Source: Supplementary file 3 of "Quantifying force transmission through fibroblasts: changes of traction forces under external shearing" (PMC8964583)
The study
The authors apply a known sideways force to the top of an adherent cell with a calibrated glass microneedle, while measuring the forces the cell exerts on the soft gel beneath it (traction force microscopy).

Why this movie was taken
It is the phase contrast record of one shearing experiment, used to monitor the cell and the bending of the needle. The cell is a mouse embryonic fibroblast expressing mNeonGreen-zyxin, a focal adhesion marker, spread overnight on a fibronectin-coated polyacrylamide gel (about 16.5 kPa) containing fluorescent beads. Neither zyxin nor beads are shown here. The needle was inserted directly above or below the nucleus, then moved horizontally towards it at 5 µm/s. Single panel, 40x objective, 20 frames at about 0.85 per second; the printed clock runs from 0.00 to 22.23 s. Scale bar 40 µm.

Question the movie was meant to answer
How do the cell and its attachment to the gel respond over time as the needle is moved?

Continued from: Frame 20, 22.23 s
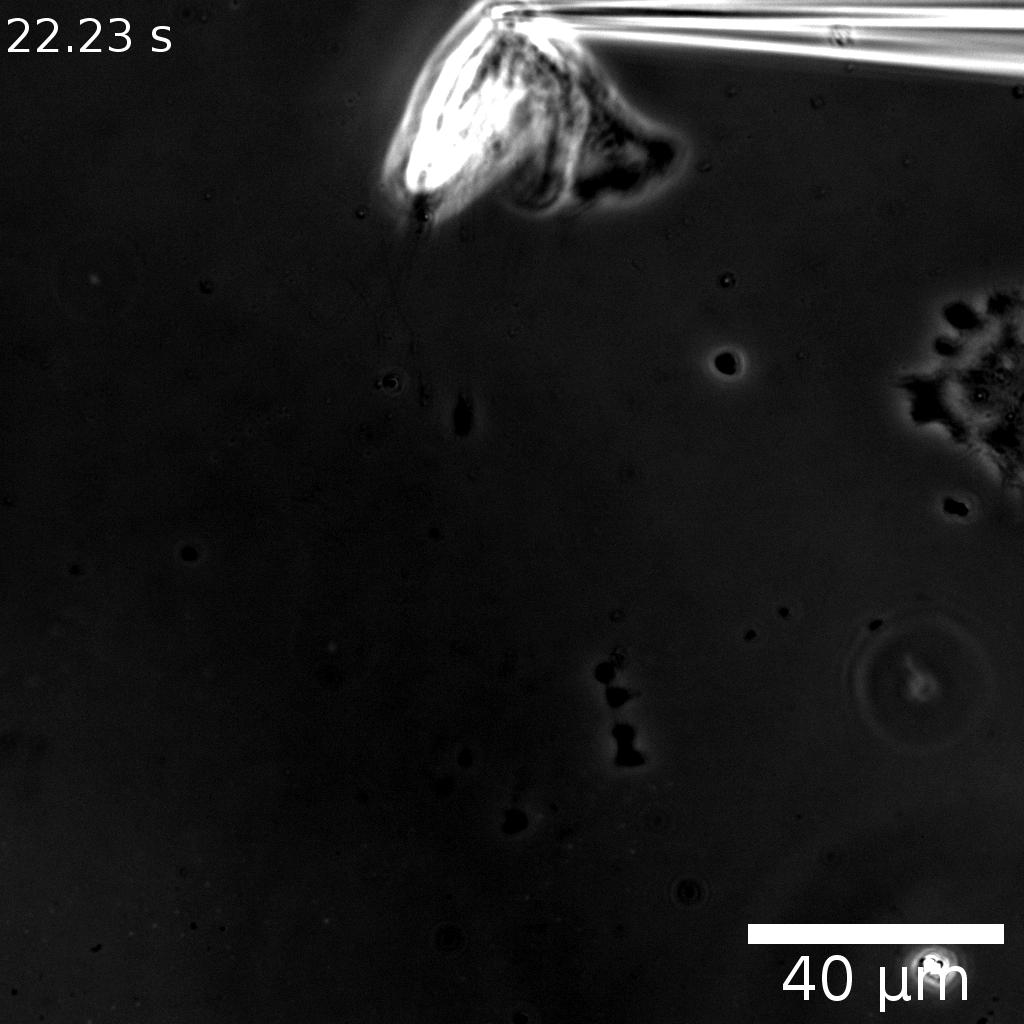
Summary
This fibroblast is a tensed cytoskeletal network, coupled to its nucleus and held to the gel by adhesions, probably concentrated at the lamella and tapered rear corners. Its load rose almost steadily from the start, shown by a needle tilt that grew by about 0.4° per second. One interruption came between 4.68 and 5.85 s, when the tip jumped over 4 µm while the granules behind it barely moved, probably a slip, and the near side of the nucleus began to deform. From 6 to 16 s the tip passed beside the nucleus, dragging cytoplasm on its own side at a third to a half of its speed, while the opposite flank bowed slowly inward. Between about 10 and 12 s part of the lamellar margin gathered into a fold beside a fixed spike. Near 19 to 20 s the neck, nucleus and lamellar interior were pulled along more strongly. By 21.06 s the load had stopped rising and the lamellar corner opposite the needle was drawing in, with the rim scalloped between held points, so peeling had probably begun. By 22.23 s the cell had been torn away and folded around the needle, leaving fragments on the gel. This last step took under 1.2 s and was probably an adhesion cascade driven by needle recoil.

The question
The movie answers this mostly. The cell deforms mainly on the needle's side while its ends hold (0.00 to 16.38 s), strains more widely (19.89 s), yields with local peeling (21.06 s), and loses almost all attachment by 22.23 s. The rear corners did not move detectably before that, so whole-cell attachment failed abruptly after local yielding, rather than by gradual sliding. At release the shaft returned to its starting tilt and the tip to about where an unbent needle would be, so the earlier tilt was mainly elastic bending, not rotation of the mount; the tip lagged the base by roughly 70 µm just before release. Phase contrast does not show calibrated force, gel strain or zyxin, so it cannot say which adhesions carried the load, whether they were remodelled, or which failed first. The frame interval hides the order of rupture. Needle calibration with the traction and zyxin records would be needed.

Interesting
First, several fragments at 22.23 s lie almost where the fold, spike and neighbouring lamellar margin had been since about 12 s, and another where a lobe of the outer rim stood at 21.06 s. These sites may have been so firmly attached that the cell tore around them. The positional match is good; the mechanism is a guess. Zyxin, integrin and membrane imaging before and after rupture would test it.

Second, by 16.38 s the two nucleoli are about a fifth closer than at the start, mostly because the nearer one moved. This could be uneven nuclear strain passed through cytoskeleton and nuclear envelope, or tilt. I am confident of the shortening, less of its exact size, and not of its cause. Three-dimensional chromatin imaging, with and without disrupted LINC complexes, would separate these.

Third, the cell came away largely as one connected sheet, suggesting that its internal cohesion exceeded most of its attachment strength at this loading rate. Another example cell from the same study also held its ends and then came off whole between two successive frames. I am moderately sure. Varying needle speed and fibronectin density, or inhibiting myosin, with faster imaging would test it.

